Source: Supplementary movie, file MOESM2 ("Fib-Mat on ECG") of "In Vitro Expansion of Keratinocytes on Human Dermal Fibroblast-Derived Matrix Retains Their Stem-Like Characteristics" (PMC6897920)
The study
The authors grow primary human neonatal keratinocytes without feeder cells, in a defined serum-free medium, on different substrates, and compare how the cells behave. The substrates are Fib-Mat (matrix laid down by cultured adult human dermal fibroblasts under macromolecular crowding, then stripped of cells with phospholipase A2), collagen I, and no coating.

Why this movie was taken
It is one of six time-lapse films covering the three surface conditions on etched glass or tissue culture plastic. Here keratinocytes (passage 4 or 5) are on Fib-Mat over etched glass. They were seeded and left overnight to attach before filming. Single panel, unlabelled cells, greyscale transmitted light (it looks like phase contrast), 10x objective, one frame every 15 min; the printed clock (h:min) runs from 00:00 to 45:45. No scale bar. Which fibroblast donor made the matrix is not stated for this movie.

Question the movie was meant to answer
How do keratinocytes on this substrate move, group and change in size or shape over about two days?

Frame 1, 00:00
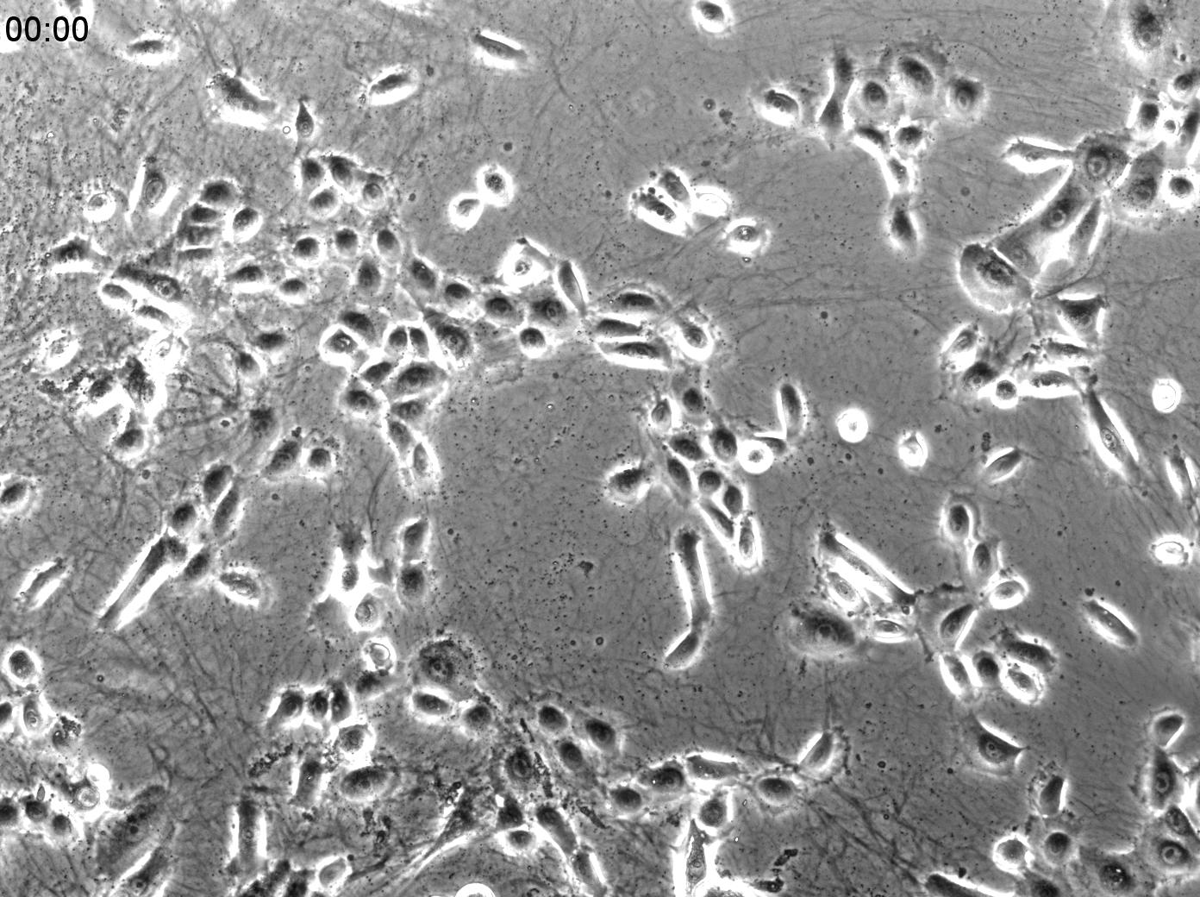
Primary human keratinocytes, the cells that form and renew the epidermis, are living here on a matrix made by dermal fibroblasts that have since been stripped away. That matrix survives as the fine branching strands running between the cells, probably bundles of collagen and fibronectin with other retained proteins. Keratinocytes normally grip matrix through integrins, crawl by pushing out actin-driven lamellipodia, and join neighbours through cadherins and desmosomes. In other work, matrix contact helps keep them small and proliferative, while differentiating or senescing cells enlarge and flatten. With no feeder cells or serum, the experiment probes how far this substrate shapes movement, grouping and cell size.

After a night of attachment, the culture is sparse and mixed. Most cells are small and compact, gathered in loose clusters and chains separated by wide stretches of open matrix, so there is room to migrate and divide. Others are elongated, some perhaps guided by the fibrils, though one frame cannot show migration. A few much larger, flatter cells with a broad rim around the nucleus are probably further along toward differentiation or senescence. The scattered round, bright cells are only weakly spread; they could be dividing, loosely attached or dying, and later frames should help separate these.

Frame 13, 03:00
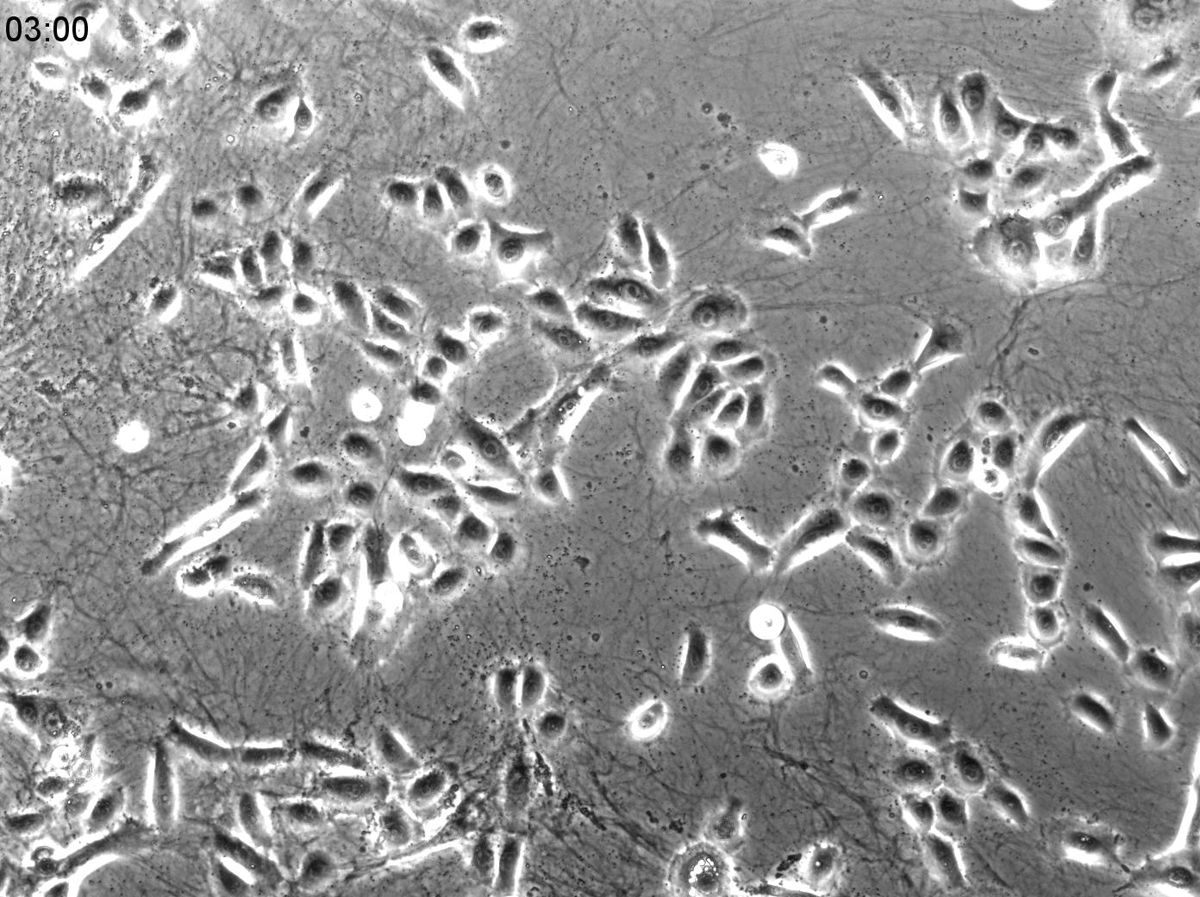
The small keratinocytes are crawling vigorously, and their groups behave as temporary associations rather than fixed colonies. Over three hours many travel several body lengths in different directions, and chains break, merge and re-form, while the fibroblast-derived strands beneath stay in place. The cells are therefore moving over a stable support, probably by lamellipodial protrusion and rapid turnover of integrin attachments, with cell–cell junctions weak enough to let neighbours exchange. One stretched cell or pair in the central clearing thins to a thread by 02:00 and has let go by 02:30, as expected when a trailing attachment yields to contractile tension.

The large, flat cell in the upper-right group barely shifts, so size and motility already seem linked, though this is only one example. Some round, bright cells prove transient: two near the right-centre give way to a compact foursome by 01:00. Division followed by respreading is plausible, but mixing with neighbours prevents certain lineage assignment.

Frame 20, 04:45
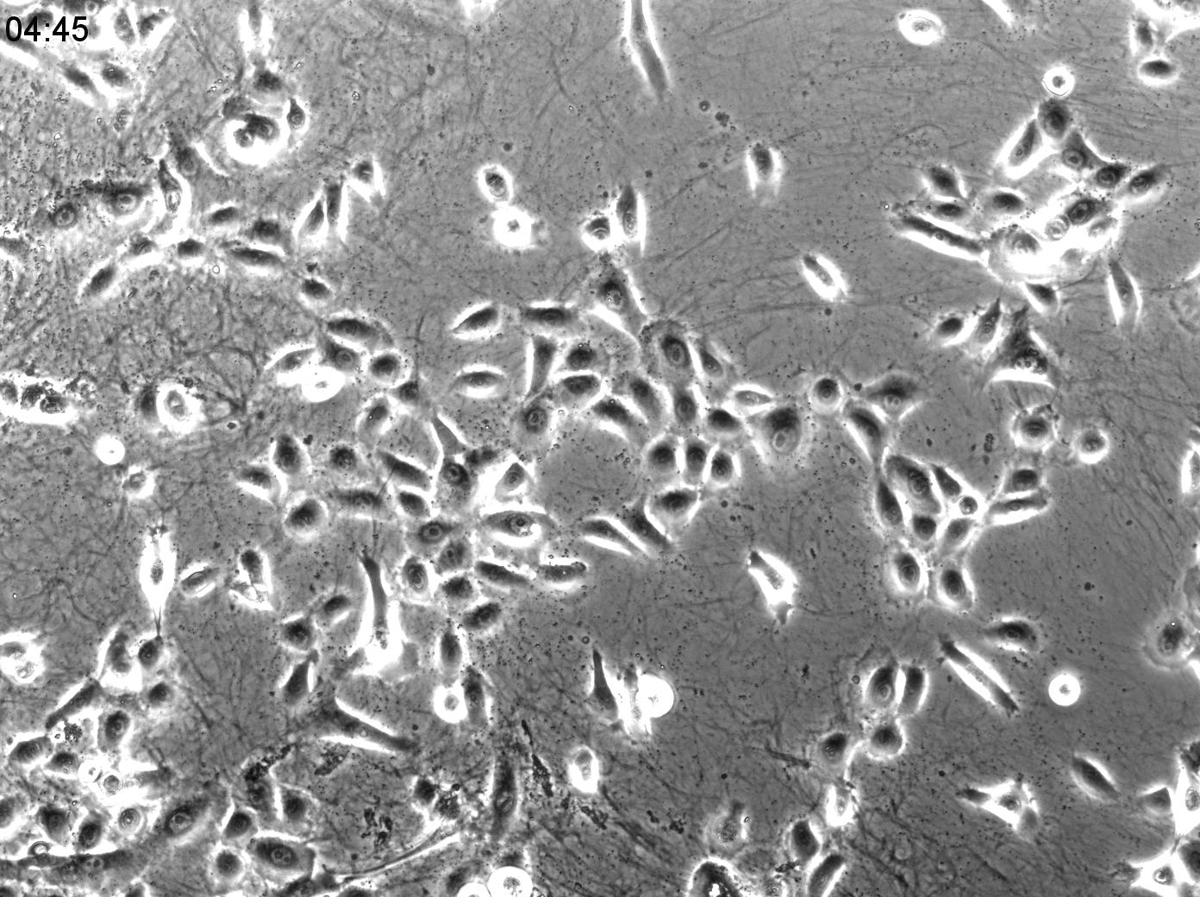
Small keratinocytes are now building and breaking contacts within an hour or less, so grouping looks like a balance between adhesion and motility. In the central clearing, one of two end-to-end cells lets go by 03:30, draws up into a compact, bright body, then regains an angular, spread outline by 04:45. Its former partner stays with the right-hand group, and by 04:00 cells bridge that group to the central cluster, a link that persists. Meanwhile the cluster below loosens into a chain and scatters. Probably new cadherin contacts form on collision but are not yet strong enough to resist traction through integrins.

The large flat cell at upper right again holds its place while smaller neighbours rearrange, strengthening the size–motility link. One round cell below the clearing stays round throughout, shifting along with a spread cell beside or beneath it. That is long for mitosis, so it is more likely a loosely attached or dying cell being carried.

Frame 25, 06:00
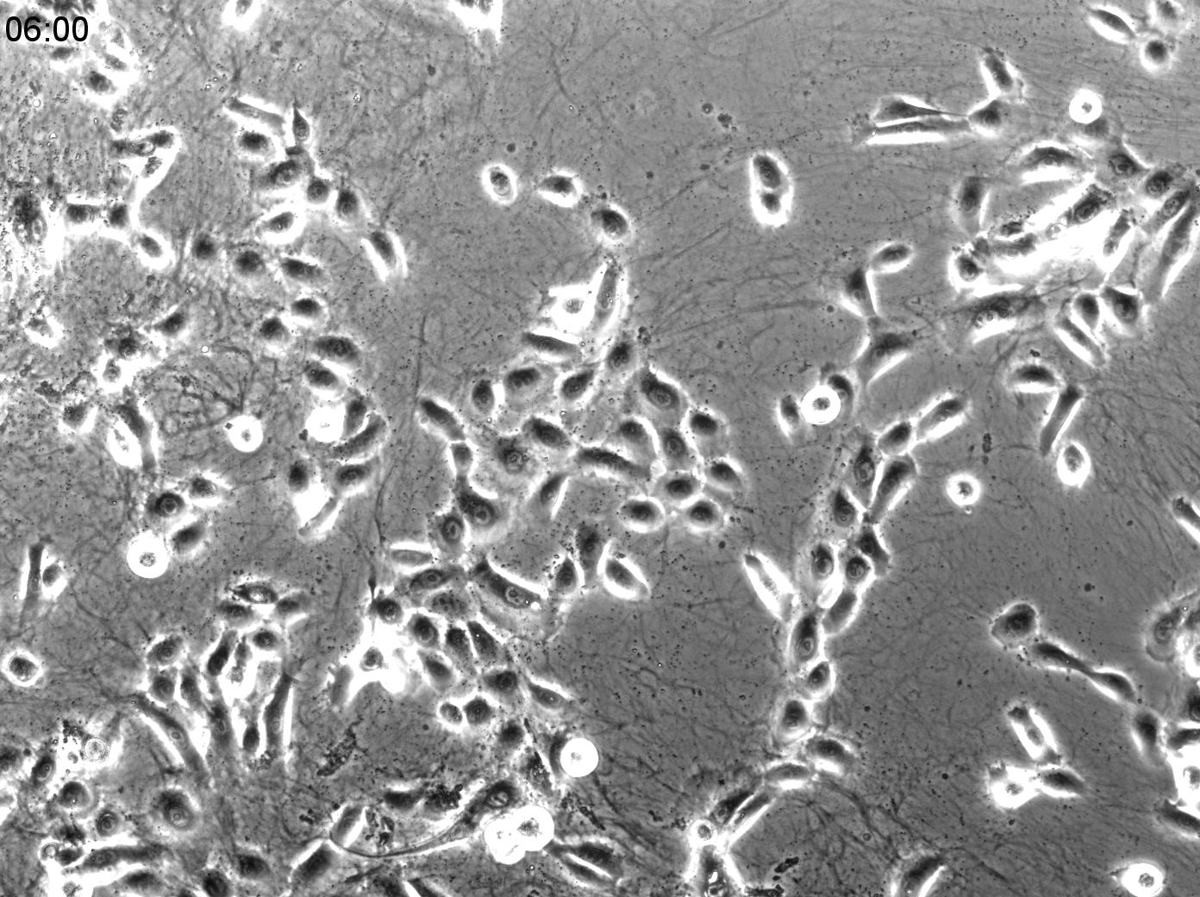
Small keratinocytes are reorganising from broad patches into longer files, through contacts that remain easy to break. I called the bridge from the central cluster to the right-hand group persistent at 04:45, but it has opened by 06:00. Meanwhile the right-hand group lengthens and meets the cells below it in one continuous chain. Its shift also brings it against the previously detached cell in the clearing, which hardly travelled itself. Higher up, two solitary cells approach, touch around 05:30 and remain paired end to end. Contact thus seems to favour temporary adhesion, probably with cadherins opposing integrin-based traction.

Left of centre, a stretched cell keeps its body almost still while its long tail thins to a thread beside a matrix strand. Its distal attachment is probably holding against contraction, perhaps because the tail grips that fibril.

The round cell below the clearing is still round and drifting, further weakening mitosis as its explanation.

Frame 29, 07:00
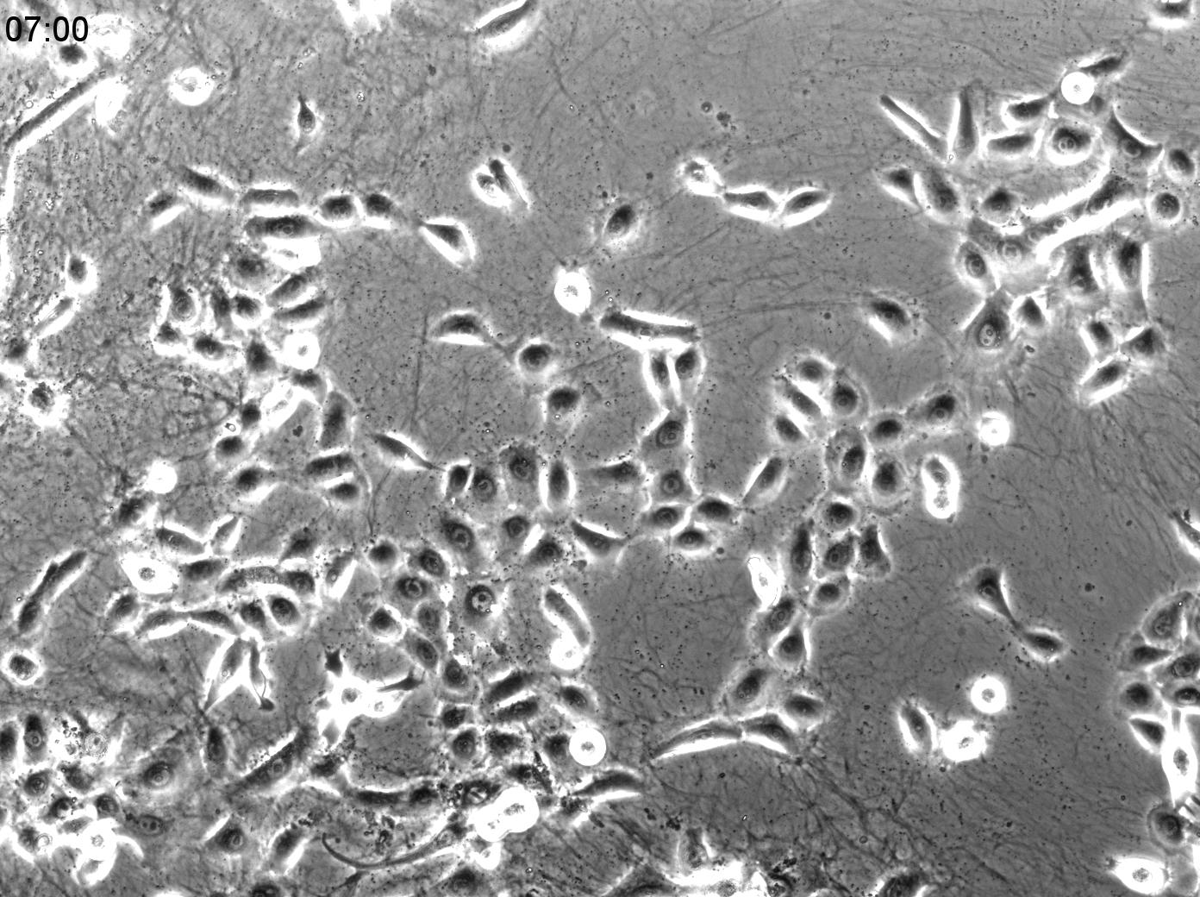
The small keratinocytes are converting the broad central patch into an open network of narrow files, moving collectively yet still trading partners. Its upper part stretches out and scatters, while an elongated cell now spans most of the gap to the right-hand group, which gathers at its upper end as its lower end parts from the cells beneath. Elsewhere, two lone cells meet by 06:15 and stay together, and the solitary pair gains a third member by 07:00. Cadherin contacts thus probably steer these cells without locking them together.

Neighbours stream past one large flat cell in the central patch, which shortens from elongated to round but travels little; the upper-right one also holds its place, again linking size with low motility.

The dark process reaching toward the strand left of centre is gone by 06:15, leaving the strand in place, consistent with tail release from intact matrix. Nearby, a bright, many-armed cell (or stack) draws in around pinned arms, suggesting contraction against surviving attachments.

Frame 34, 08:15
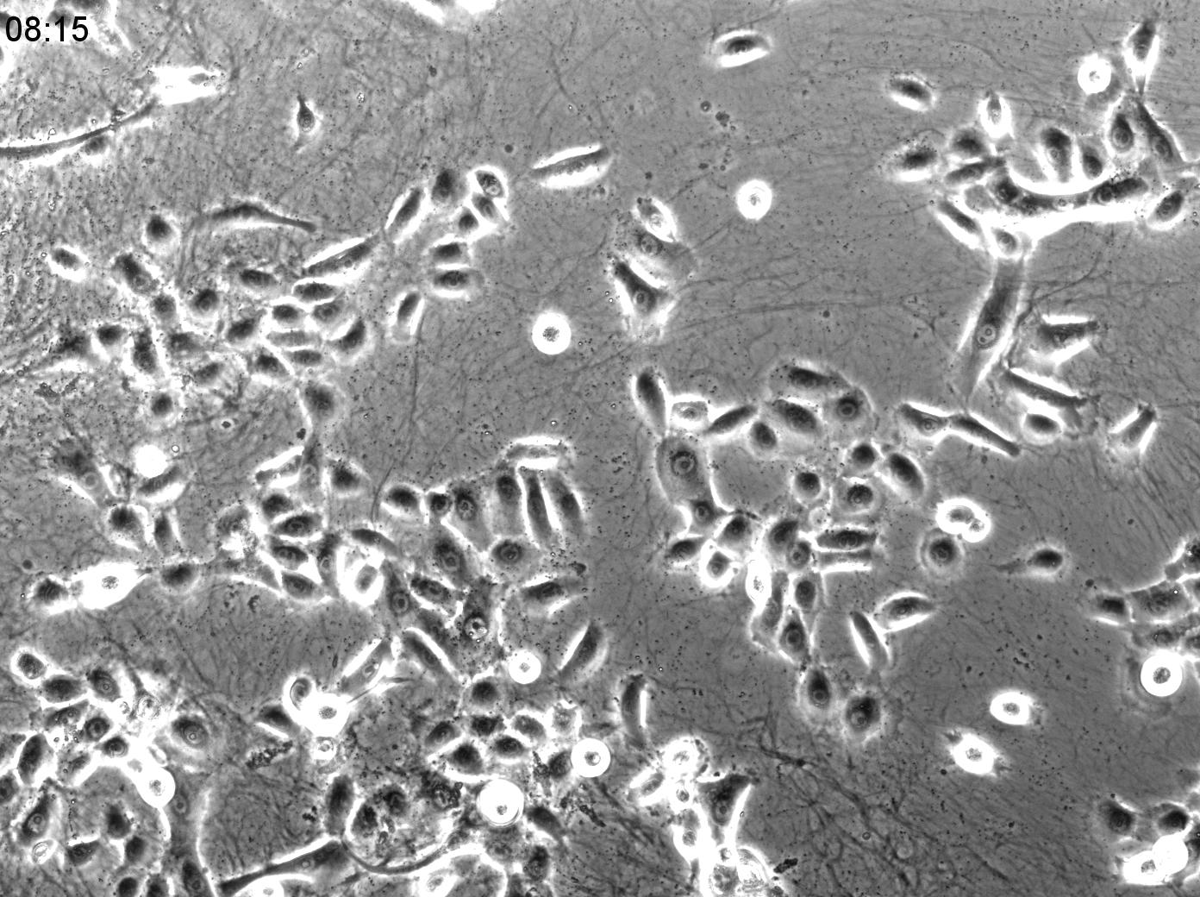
The small keratinocytes are dividing the central network into separate groups by exchanging partners, again without forming fixed colonies. The file in the central clearing stays tethered to the left-hand patch by a stretched cell until 07:45, loses that link by 08:00, and joins the right-hand group, leaving open matrix between. Probably traction through integrins exceeded what this narrow cadherin-bearing contact could hold. The trio higher up has already dispersed by 07:45. The pair right of centre draws out to a thread and parts by 08:00; one member ends against the right-hand group, the other alone with a trailing tail.

The many-armed cell rounds as its arms disappear until one thin tether remains, strengthening the contraction reading.

In the upper-right group, one large cell draws out lengthwise while its nucleus hardly moves. Low motility therefore does not mean a fixed shape: such a cell may be anchored, yet remodel its cytoskeleton or be pulled by neighbours.

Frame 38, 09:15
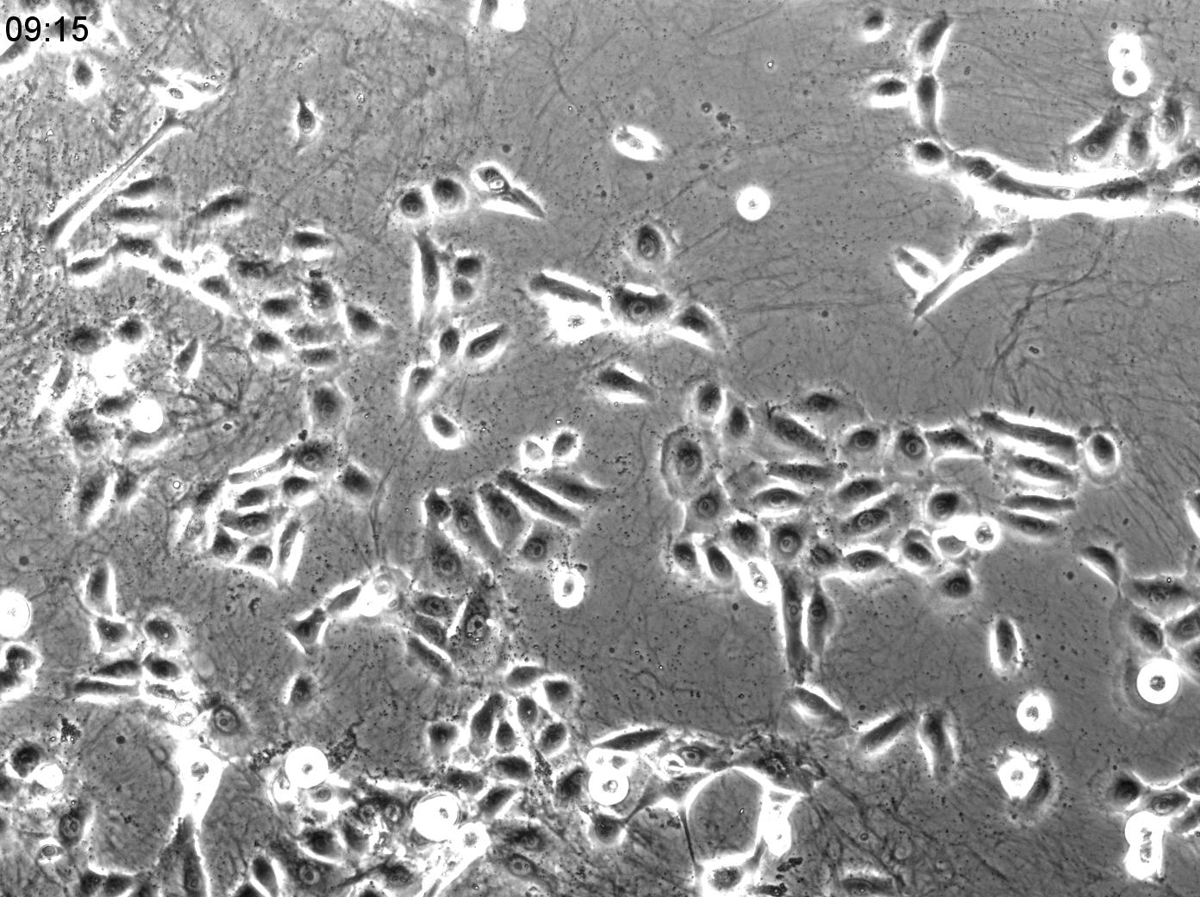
At least one keratinocyte appears to divide while the others keep regrouping, so part of this culture is still proliferative. At the upper edge of the central patch, an elongated cell rounds up by 08:45, looks two-lobed by 09:00 and has become two small round cells by 09:15. That sequence fits mitosis and cytokinesis better than a chance meeting.

The right-hand group compacts into a sheet. Cells that lay below the large stretched cell join its far edge, where several now lie side by side, probably as cadherin contacts spread along their flanks.

By 09:00 that stretched cell has parted from the cells below; it then shortens and shifts toward the upper group. I suggested at 08:15 that it was anchored, but its hold was temporary, which weakens the size–motility link.

The many-armed cell loses its last tether by 08:30 and drifts away still round, so weakening adhesion is likelier than ordinary retraction, though mitotic rounding remains possible.

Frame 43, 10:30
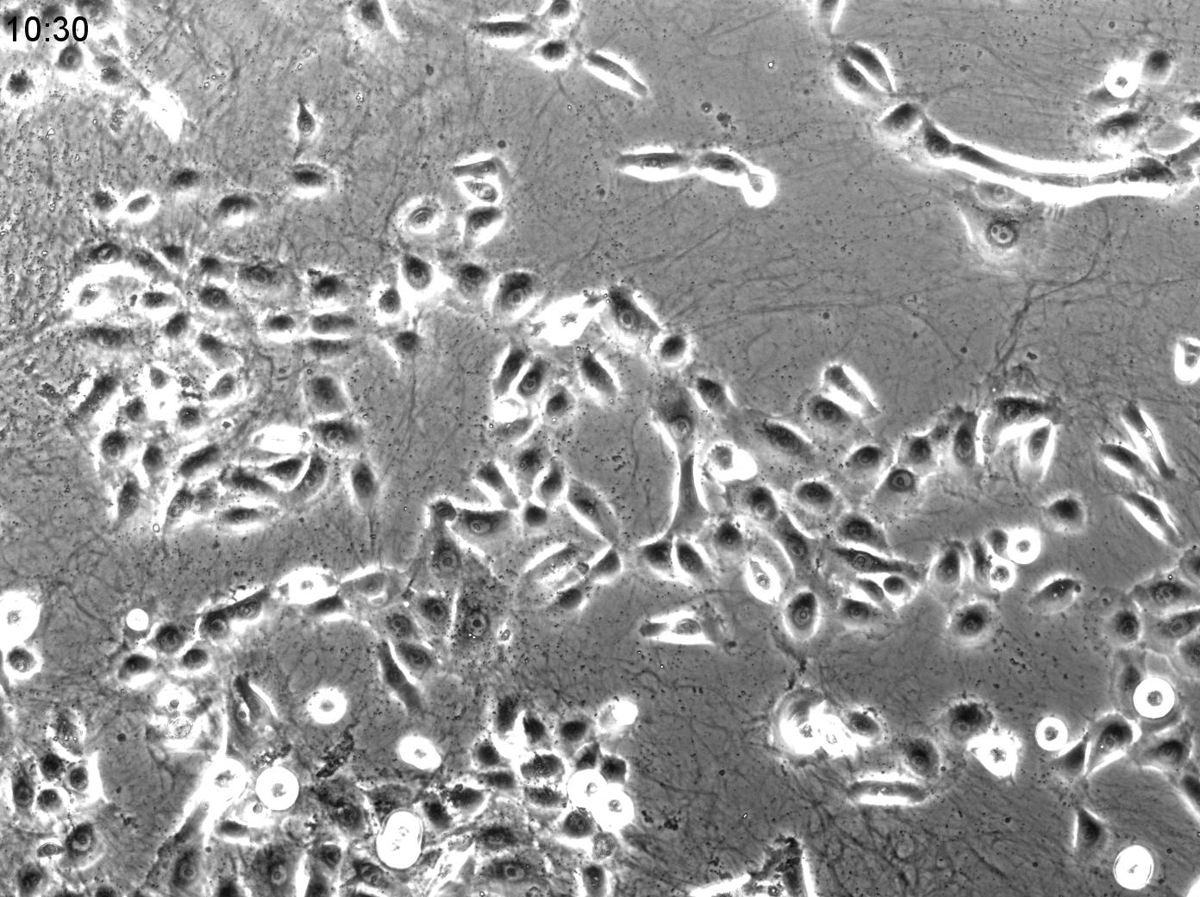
Opposing traction breaks one keratinocyte bridge while migration builds others. Near the lower edge, stretched cells framing bare matrix narrow to a thin link by 09:45 and part by 10:00; the ends draw back into compact masses. This fast recoil fits actomyosin tension outmatching a junction or matrix attachment. At upper left, the long spindle likewise gives way between 10:00 and 10:30, probably retracting into its lower end.

The central and right-hand groups rejoin, first through an upper file by 10:15, then below by 10:30, enclosing open matrix. Their separation at 08:15 was therefore temporary. Beside this gap, an elongated cell stretches below the large flat cell, which itself lengthens.

The presumed daughters seen at 09:15 respread by 09:45, supporting division. In the right-hand group, a cell is round by 09:45 and two-lobed by 10:15: probably another division, though an overlapping neighbour is possible. The released large cell at upper right reflattens, so its elongation was reversible.

